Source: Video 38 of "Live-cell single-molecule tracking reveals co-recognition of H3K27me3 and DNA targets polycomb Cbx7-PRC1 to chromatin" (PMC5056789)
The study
The authors track single HaloTag-labelled Cbx proteins, subunits of the Polycomb complex PRC1, in living mouse embryonic stem cells, and use knockout cells and mutant proteins to study how they associate with chromatin.

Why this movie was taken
It belongs to the residence-time series for Cbx7 variants. Wild-type (PGK12.1) mouse embryonic stem cells stably express HaloTag-Cbx7 ATLm, in which the basic amino acids of the AT-hook-like (ATL) motif, next to the chromodomain, are replaced by alanine or glycine. The green spots are the fluorescent dye JF549 bound to HaloTag; labelling is sparse so that single molecules can be seen. Single panel, inclined (HILO) illumination. Each frame is a 30 ms exposure followed by 170 ms dark, so 0.2 s per frame; 250 frames, clock 0.0 to 49.8 s. Scale bar 2 µm. No nuclear marker or outline is shown. Dye bleaching also ends spots.

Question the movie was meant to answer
How long do individual molecules of this Cbx7 mutant stay in one place, and how many do so?

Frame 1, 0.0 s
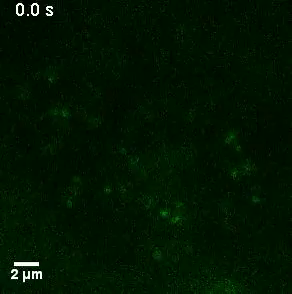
Cbx7 is the chromatin-reading subunit of canonical PRC1, the Polycomb complex that compacts and silences developmental genes in embryonic stem cells. Work elsewhere shows that its chromodomain recognises H3K27me3, the mark laid down by PRC2, while its C-terminal Cbox joins it to Ring1b and the rest of PRC1. The neighbouring basic ATL motif is thought to add contacts with DNA. A Cbx7 molecule normally alternates between diffusing through the nucleoplasm and pausing on chromatin. Here the ATL charges are removed but the chromodomain is left in place, so the movie asks whether the chromodomain and remaining contacts can still hold the protein. The cells are wild type, so endogenous Cbx7 is presumably present too.

At this moment roughly fifteen to twenty HaloTag-Cbx7 ATLm spots are detectable, several of them compact, such as the bright pair lying about 1 µm apart. Those molecules moved little during the 30 ms exposure, as chromatin-bound protein would; fast diffusers would smear into the background. The fainter, hazier spots may be moving or out of focus. The spots span about 16 µm, wider than a typical stem-cell nucleus, so probably more than one nucleus contributes. One frame cannot distinguish stable binding from a brief pause; persistence over the next frames will.

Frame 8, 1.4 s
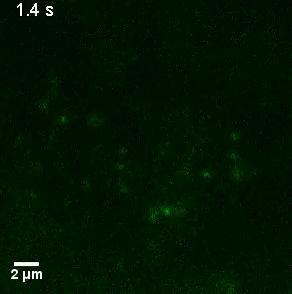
HaloTag-Cbx7 ATLm separates here into molecules that hold their place and others that come and go within a few hundred milliseconds, so losing the ATL charges has not abolished confinement. The brightest spot, in the lower-central group, stays put throughout the 1.4 s, as do a few dimmer ones, including spots near the right-hand and left-hand edges of the labelled region. Free protein would cross several micrometres in that time, so these are probably chromatin-bound, perhaps held by the chromodomain or through PRC1 partners.

The bright spot's neighbour does not persist: it is displaced or replaced within 0.2 s and then appears as changing haze, so its compactness at 0.0 s did not show stable binding. Two spots low in the field are lost by 0.4 and 0.8 s, through release, bleaching or leaving focus. A spot seen right of centre at 1.2 s lies about 1 µm away at 1.4 s, either one mobile molecule or two different ones.

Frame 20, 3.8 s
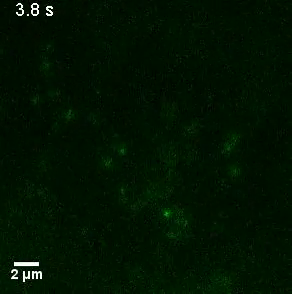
HaloTag-Cbx7 ATLm now shows a spread of dwell times, from a few frames to several seconds. The brightest spot remains within roughly 0.3 µm of its starting position, so its confinement has lasted at least 3.8 s. That is probably chromatin binding without the ATL charges, with the small wander reflecting chromatin motion and localisation error. Spots around it appear 1–1.5 µm away at different places, consistent with molecules diffusing past or binding briefly.

On the right, three aligned spots hold position until 3.4 s. By 3.8 s the lowest remains, while the upper two give way to one elongated smear, suggesting movement during the exposure, though overlapping or defocused molecules could look the same. Left of centre, a spot recurs at one site throughout, either one molecule or successive visitors. The compact spot farther left is lost by 2.2 s, and a new one about 0.7 µm away at 3.8 s need not be the same molecule. Release, bleaching and defocus remain indistinguishable for individual losses.

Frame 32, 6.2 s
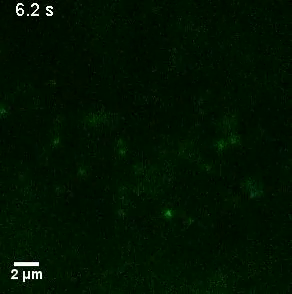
HaloTag-Cbx7 ATLm still has a long-lived confined class: the brightest molecule has kept its place for 6.2 s and stayed compact. This strengthens the case for chromatin engagement without the ATL charges, although probable chromodomain or PRC1 contacts remain untested here. The site left of centre is also occupied throughout, with a second dim spot beside it from about 5.4 s.

On the right, the smear resolves into two spots about 1 µm apart by 5.4 s, so my earlier reading of motion during exposure is weaker than two neighbouring molecules. The molecule below them lasts until 5.8 s, then is lost. A short-lived binder, or a pause, appears low on the right at 5.4 s and is absent at 5.0 and 5.8 s.

Farther left, a spot seems to advance about 2 µm in 2.4 s, more than expected for chromatin; it may be a slowly moving molecule, perhaps outside the nucleus, or successive ones.

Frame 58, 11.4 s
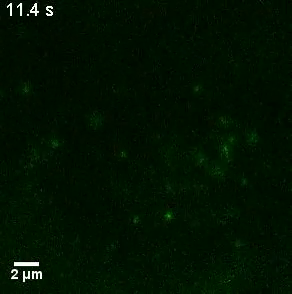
A few HaloTag-Cbx7 ATLm molecules keep their places while most detections turn over. The brightest spot is within about 0.2 µm of its 6.2 s position throughout, so its confinement now spans at least 11.4 s, with binding begun before the movie. That fits stable chromatin association, though this one molecule says little about how many bind stably.

Several compact spots at 7.0 s are absent from their sites by 8.0 s, consistent with brief binding, bleaching or defocus. High on the right, a site is occupied from about 9.4 to 11.4 s, an intermediate dwell.

The dimmer left-of-centre spot is also present in every frame. It falls to less than half its brightness at 10.6 s and is back 0.2 s later, as a blink or brief focus change would look, so one molecule probably remains there throughout. A site farther left looks empty at 8.8 and 9.6 s, then fills again, where a new visitor is more likely.

The right-hand pair, about 1 µm apart, is found in every frame too and forms a streak when the two overlap. Two molecules are probably held there for more than 5 s, with hazier neighbours gathering around them by 11.4 s.

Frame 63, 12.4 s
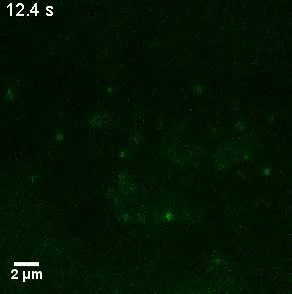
HaloTag-Cbx7 ATLm keeps a small, long-lived confined fraction while the right-hand pair is lost. The brightest molecule has not moved detectably, extending its confinement to at least 12.4 s. The left-of-centre molecule is present at the same place in every frame. The site high on the right now spans about 3 s.

One member of the right-hand pair is last seen about 11.8 s and the other about 12.2 s, after both had been followed for some 7 s. A third compact spot beside them lasts only from 11.6 to 12.0 s, and haze is left by 12.4 s. Such close losses could be separate releases or bleaching, or a local move of that chromatin out of the illuminated layer, which would carry neighbours away together. Near the right edge, a molecule arrives at 11.8 s and holds for at least 0.6 s, a new confinement episode that begins within the movie.

On the left, one spot shifts about 0.6 µm by 11.8 s and then stays, perhaps a brief release and recapture, or a different molecule.

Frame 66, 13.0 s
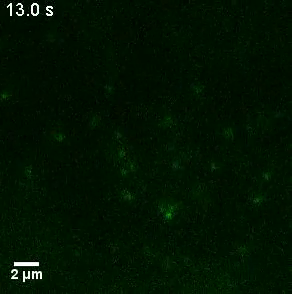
Most HaloTag-Cbx7 ATLm molecules remain dynamic around a few held ones. The brightest stays within about 0.1 µm, extending its confinement to at least 13.0 s. Haze beside it appears at 12.6 s, vanishes, then fans out above it at 13.0 s; these are probably other molecules passing through a site that does not retain them, rather than motion of the bound one.

The left-of-centre site, high-right site (now 3.4 s) and a spot high on the left also keep their places, though dimly and hazily at times, so continuous residence by one molecule is less secure there. The molecule near the right edge dims and shifts about 0.4 µm; another appears below it by 12.6 s and is still there at 13.0 s, perhaps a new brief binding.

On the right, a bright, broad spot at 12.8 s is gone from its site 0.2 s later, with a fainter one about 1.3 µm away. That suits release and diffusion, but bleaching plus a new arrival would look alike.

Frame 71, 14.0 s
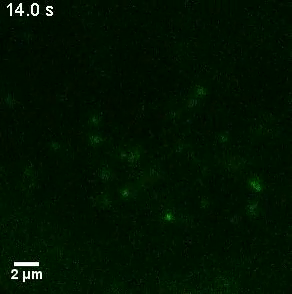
Confined HaloTag-Cbx7 ATLm persists alongside short visits. The brightest molecule stays within about 0.2 µm, so it has been confined for at least 14.0 s, while the haze fanned above it is gone by 13.2 s. That supports passing or defocused molecules rather than movement of the bound one.

Near the right edge, a detection shifts nearly 1 µm between 13.2 and 13.4 s, then recurs within about 0.5 µm to 14.0 s, brighter and elongated. One molecule may have been released and recaptured, but a new arrival, and perhaps a second overlapping molecule, is equally plausible. The molecule below it is lost from its site by 13.6 s, so it was at most a brief binder.

The high-right site is still occupied, now 4.4 s. High on the left, a hazier spot lies within about 0.3 µm of one place in every frame; it has been there since 0.0 s with only a few missed frames, so it is probably another long-held molecule, slightly out of focus, rather than an intermediate dwell. A broad haze above centre at 13.6 s, not retained there as a compact spot, is probably mobile or defocused protein.

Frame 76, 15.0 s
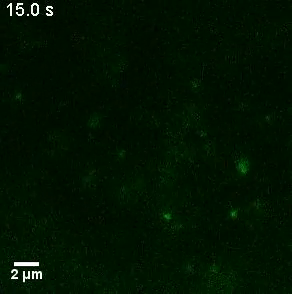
HaloTag-Cbx7 ATLm keeps its few confined molecules while exchange near the right edge speeds up. The brightest molecule stays within about 0.2 µm, bringing its confinement to at least 15.0 s. A dimmer compact site left of centre also holds in every frame, as does the hazier one high on the left. A spot about 1.5 µm below the latter at 14.0 s is hardly seen afterwards, as a brief visitor would be.

Near the right edge, the bright molecule leaves its site within 0.2 s, and two spots appear roughly 2 µm away. One holds to 14.4 s, blurs at 14.6 s, then a broad spot forms near the same place by 15.0 s. Its width suggests local motion, defocus or overlapping molecules rather than one tightly held protein. Below it, another molecule becomes compact and stays within about 0.3 µm from 14.6 s, probably a new binding episode.

The high-right site stays occupied to 14.8 s (5.2 s in all), then a spot lies about 0.6 µm away. Site occupancy again need not mean one molecule's residence.

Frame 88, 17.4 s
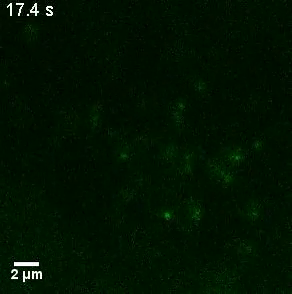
HaloTag-Cbx7 ATLm keeps the same few held molecules while the right-hand region empties and refills within about 2 s. The brightest spot is back within about 0.1 µm of its place, so its confinement reaches at least 17.4 s. It broadens and brightens at 16.2–16.6 s, then a second spot lies about 1.5 µm away at 17.0 s and another about 2.3 µm away at 17.4 s. Probably a mobile molecule overlapped the bound one and left, although separate visitors fit too.

The left-of-centre site is occupied in every frame, moving only about 0.2 µm. The high-right molecule stays within about 0.4 µm, so its earlier 0.6 µm shift could be local wander rather than replacement.

By contrast, the broad spot near the right edge is gone by 15.4 s, fitting a mobile or defocused molecule, and the compact one below it lasts only to 15.8 s, a dwell of roughly 1.2 s. A new molecule arrives near the right edge at 16.0 s and is still within about 0.3 µm at 17.4 s, a holding episode whose start is seen. Several hazy molecules gather beside it by 17.4 s, mostly too diffuse to count as bound.

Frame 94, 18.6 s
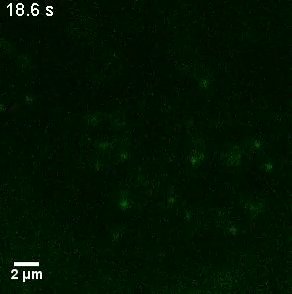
HaloTag-Cbx7 ATLm loses its brightest held molecule here, while two dimmer ones held equally long remain. The brightest spot is still at its site at 17.6 s but gone by 17.8 s, and the site shows no comparable spot through 18.6 s. Its confinement therefore lasted at least 17.6 s, a minimum because it began before the movie. An abrupt loss without prior dimming fits either release from chromatin or single-step JF549 bleaching. A faint spot about 1.2 µm away at 18.6 s does not establish recapture.

The left-of-centre molecule, followed in nearly every frame since 0.0 s, and the hazier one high on the left stay in place. The high-right site now spans about 9 s, and the compact molecule near the right edge holds for the full 1.2 s, with brief brightening at 18.2 s, probably from a passing molecule. Below the left-of-centre site, a new confinement episode starts by 17.8 s and continues to 18.6 s. Haze beside that place at 17.6 s, while the brightest molecule was still in place, argues for a different molecule.

The haze between the right-hand sites sharpens at 18.0 s and spreads again, suggesting mobile or only briefly paused protein.

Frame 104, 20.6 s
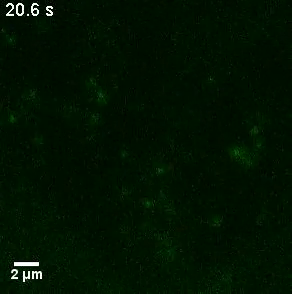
With its brightest held molecule gone, HaloTag-Cbx7 ATLm mostly shows dwells of about one to two seconds, alongside a few longer-occupied sites. The left-of-centre molecule is dim but present in every frame, now for 20.6 s, so it has outlasted the brightest one. The hazier one high on the left also stays. The high-right site, now about 11 s, wanders about 0.6 µm, perhaps with local chromatin motion.

Shorter stays end: the molecule below the left-of-centre site is lost after about 1.4 s, and another near centre stays within about 0.5 µm until 19.6 s, then fades. Low on the right, a molecule keeps its site from 17.8 to 20.2 s; at 20.6 s a spot lies 1.5–2 µm away, through release and movement or replacement. Two compact spots new to the lower-central area at 20.6 s have not yet shown binding.

Near the right edge, the upper compact molecule holds while the lower disappears by 19.0 s. The neighbouring haze stays near one place throughout, so my reading of merely passing protein is weakened: several confined molecules, or defocused ones, fit better.

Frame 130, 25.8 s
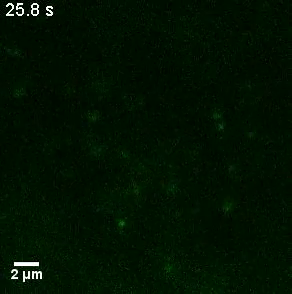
HaloTag-Cbx7 ATLm continues to start new holding episodes, so retention without the ATL charges was not limited to molecules already bound when the movie began. In the lower-central area, a bright compact molecule appears at 24.0 s at full brightness and moves no more than about 0.2 µm through 25.8 s, probably chromatin-bound for at least 1.8 s. A dim spot lay near that site at 21.4 s, but the site was empty at 22.4 and 23.2 s, so revisiting is possible.

The two oldest holds persist in every frame: the dim left-of-centre molecule, and the hazier one high on the left, about 3.5 µm away. Both date from 0.0 s, and such unbroken detection makes exchange between molecules unlikely. The high-right site is vacated by 21.4 s, and the two lower-central newcomers from 20.6 s leave just as quickly.

Near the right edge, the molecule held since 16.0 s, or its successor, lies about 1 µm away by 24 s and recurs there. The haze beside it sharpens at 23.2 s, keeps its place to 25.0 s, then is gone at 25.8 s, fitting confinement followed by release, bleaching or defocus. Low on the right, detections jump 1–2 µm or more between samples, suggesting mobile or successive molecules.

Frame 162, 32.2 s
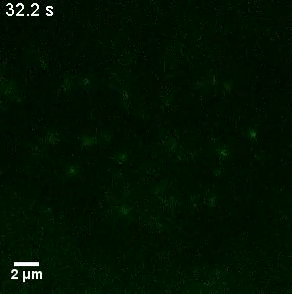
HaloTag-Cbx7 ATLm keeps cycling between short visits and holds of several seconds. The bright lower-central molecule stays within about 0.2 µm to 29.6 s and is gone by 29.8 s without prior dimming. Having appeared at 24.0 s, it was held for about 5.6 s, with both start and end seen; release or single-step bleaching could end it. A dimmer spot about 1 µm away at 32.2 s does not establish rebinding.

The hazier molecule high on the left is last seen at 30.8 s and its site is empty from 31.0 s, ending some 31 s of occupancy. A hazier spot about 1.5 µm away at 31.2 s need not be the same molecule. The dim left-of-centre molecule remains in every frame, now for 32 s.

Farther left, a new holding episode starts about 26.4 s and continues to 32.2 s, nearly 6 s if it is one molecule. Its drift of up to 0.8 µm could reflect chromatin motion or exchange. A site near the right edge recurs in almost every frame, dimming at 29.0 and 31.2 s, perhaps through blinking.

Two bright molecules on the right at 30.0 s hold their places for only about 0.4 and 0.8 s, as expected for brief binding.

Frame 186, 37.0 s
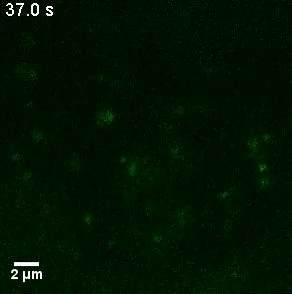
HaloTag-Cbx7 ATLm keeps one position-stable molecule left of centre while most others exchange within a second or so. It is the dim one followed since 0.0 s, seen again in all but one frame here and within about 0.2 µm. Its hold of about 37 s is already twice the brightest molecule's 17.6 s, which shows that loss of the ATL charges does not exclude very long retention. The bright elongated spot about 1.2 µm away at 37.0 s is probably another molecule.

Near the right edge, the upper held spot creeps outward by about 0.9 µm between 33.0 and 36.2 s, in steps of no more than about 0.35 µm, then stays. The left-of-centre molecule does not shift, so this is not drift of the whole field; local chromatin or nuclear movement is likely, although successive molecules could look similar. Below it, a new compact molecule arrives at 36.2 s and holds to 37.0 s.

The farther-left hold stays compact to 33.0 s, at least 6.6 s, then becomes dim and hazy. High on the left, a new hold lasts from 34.6 s; the broad bright patch there at 37.0 s suggests overlap or loosened confinement. Several right-hand spots jump 1 µm or more between samples, as mobile protein or replacements would.

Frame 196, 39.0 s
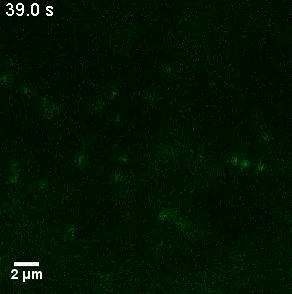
HaloTag-Cbx7 ATLm still has a small, position-stable fraction amid fast exchange. Near the right edge, the molecule that arrived at 36.2 s stays compact and within about 0.2 µm, probably bound to chromatin for at least 2.8 s. It is not the one that crept outward: that lies about 2.4 µm above, has stopped moving, and is missed only at 38.6 s, so blinking is likelier than replacement there.

The left-of-centre molecule, though dim and barely visible at 38.0 s, also keeps its place, extending its hold to about 39 s. Its elongated neighbour is gone by 37.6 s, fitting a visitor. High on the left, the broad patch sharpens again at the same site and recurs to 38.6 s, which favours overlap with a passing molecule over my suggestion of loosened confinement. That hold is about 4 s; by 39.0 s only a dim spot roughly 0.9 µm away remains.

Elsewhere, a pair right of centre at 38.0 s is absent from its place at 37.6 and 38.4 s, as brief binders or mobile protein would be. Two spots beside the compact right-edge molecule at 39.0 s have yet to show retention.

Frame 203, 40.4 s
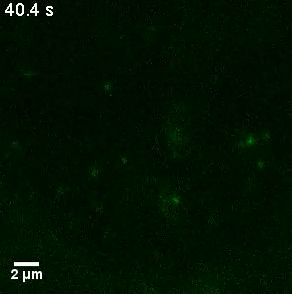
HaloTag-Cbx7 ATLm both keeps bound molecules and confines newcomers more loosely here. The compact right-edge molecule stays within about 0.3 µm, for a hold of 4.2 s since its arrival, and the dimmer one about 2.4 µm above it is present in every frame.

The two spots beside the right-edge molecule at 39.0 s were not retained: both have largely left by 39.2 s. A spot about 1.5 µm from them then shifts a further 1.4 µm by 39.4 s and stays within about 0.6 µm while brightening to 40.4 s. It still moves 0.1–0.5 µm between frames, whereas the left-of-centre molecule typically shows only 0.1 µm, so this is slowed or loosely confined protein rather than clear chromatin capture; a fresh arrival would look the same.

In the lower-central area, haze becomes a compact spot by 39.6 s, then creeps about 0.7 µm, suggesting looser confinement or successive molecules. The left-of-centre molecule persists, now for about 40 s, while broad haze above the lower-central spot is probably mobile or defocused protein.

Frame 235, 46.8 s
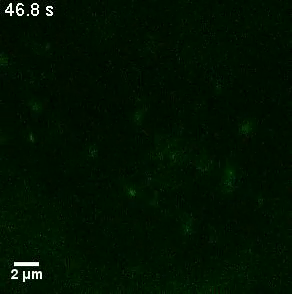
HaloTag-Cbx7 ATLm loses its longest-held molecule in this interval, and turnover then dominates. The left-of-centre molecule is last seen at 42.0 s and its site is empty at 42.2 s, ending a hold of at least 42.0 s. It was not dimming in the preceding second, so release or single-step bleaching fits best.

Near the right edge, the compact molecule drops sharply in brightness at 40.6 s and is lost after 41.4 s, and the one above it fades to about 42.0 s; the fading suggests defocus there. The bright spot beside them jumps about 1 µm at 40.6 s and keeps shifting, so its loose confinement lasted only about 1 s.

Roughly fifteen detections still appear per frame, so unbleached protein keeps reaching the illuminated layer. Right of centre, a dim spot recurs in about two thirds of frames from 41.0 s within about 0.2 µm, the best-held site that remains. High on the right, a dim site recurs on and off from 42.6 to 46.8 s within about 0.8 µm, perhaps an intermediate hold. A bright lower-central spot near 44.6 s stays only about 0.8 s.

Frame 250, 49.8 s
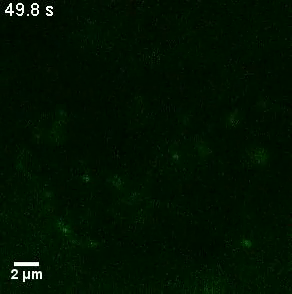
HaloTag-Cbx7 ATLm ends the movie dominated by exchange, with lasting detections at only a few places. Right of centre, the dim molecule is found in nearly every frame from 46.8 to 49.8 s within about 0.2 µm, probably still chromatin-bound; spots up to 1 µm around it are more likely passing neighbours. The high-right site recurs to 48.6 s, but drifts about 0.6 µm and is hazy, so its occupancy may include several molecules. Two bright left and lower-central molecules at 47.2 s are gone by 47.8 s. Low on the right, haze at 49.2 s gives way to a compact spot at 49.6 s that is still there at 49.8 s, possibly a capture, but the movie ends before retention can be tested.

Overall, this mutant shows many short visits, some holds of several seconds, and a few much longer ones: 17.6 s for the brightest, about 31 s high on the left and 42.0 s left of centre. Confinement, probably chromatin binding, survives loss of the ATL charges; whether its frequency or duration is reduced requires many wild-type tracks and bleaching correction.

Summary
Cbx7 brings canonical PRC1 to chromatin. Work elsewhere shows that its chromodomain reads H3K27me3, that chromodomain and ATL motif together form a DNA-binding unit (PMC5621756), and that its Cbox joins Ring1b. In the ATLm mutant the basic ATL contacts are lost, but the protein still alternates between mobility and confinement. At 0.0 s three molecules that would stay long were already in place: the brightest, held until 17.6 s and gone at 17.8 s; a hazier one high on the left, until 30.8 s; and a dim compact one left of centre, until 42.0 s. Each disappeared within 0.2 s, through release or bleaching. Around them, most molecules were lost or replaced within a few frames, and others stayed one to several seconds. New holds kept starting, such as a right-edge one at 16.0 s, a bright lower-central one from 24.0 to 29.6 s and another near the right edge at 36.2 s. After 42 s exchange dominated, although a dim molecule right of centre was still held at 49.8 s. The confined ones are probably chromatin-bound, perhaps through the chromodomain or PRC1 partners.

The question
The movie answers for one cell. Following spots that move no more than about 0.3 µm between frames gives about 75 stays of at least 1 s (median about 2 s), about 40 of at least 2 s, 14 of at least 5 s, and a few above 10 s, the longest at least 42.0 s. Chance alignment gave none of 2 s or more. The long hold is best shown left of centre at 0.0, 20.6, 37.0 and 40.4 s, and a complete episode by the lower-central spot from 24.0 to 29.6 s. Stays of 1 s or more account for about 9 of 23 detections per frame in the first 5 s and 2 of 16 by 40–45 s. That is not a bound fraction, because fast diffusers blur away and bleaching removes held molecules. Followed the same way, stays of at least 5 s supplied 15% of detections here, 42% in the study's wild-type Cbx7 movie, 40% with the ATL deleted and 3% with chromodomain and ATL both deleted. Those are single movies of differing contrast, and the two ATL mutants disagree, so whether the mutation weakens binding needs many cells and bleaching correction.

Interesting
1. The dimmest molecules stayed longest. The left-of-centre spot was found in 208 of 211 frames to 42.0 s, moving about 0.1 µm per frame, then vanished at once. This favours one long-bound molecule over repeated recapture, with moderate to high confidence. Immobile dye outside the nucleus is not excluded, and the chromodomain-deleted movie also contains a 42 s spot, so length alone does not prove H3K27me3 binding. A nuclear marker with H3K27me3 or Ring1b would test it.

2. Some molecules are slowed without being fixed. Between 39.2 and 39.4 s a spot moved about 1.4 µm, then wandered 0.1–0.5 µm per frame for about 1 s and jumped again at 40.6 s. It could be loose confinement or weak rebinding; confidence is low because replacement looks alike. Faster, sparser tracking would distinguish them.

3. The upper right-edge spot crept outward by about 0.9 µm between 33.0 and 36.2 s in small steps, while the left-of-centre molecule did not. This suggests local chromatin or separate nuclear motion, with low to moderate confidence; exchange is possible. A labelled histone and nuclear outline, tracked together with Cbx7, would test it.

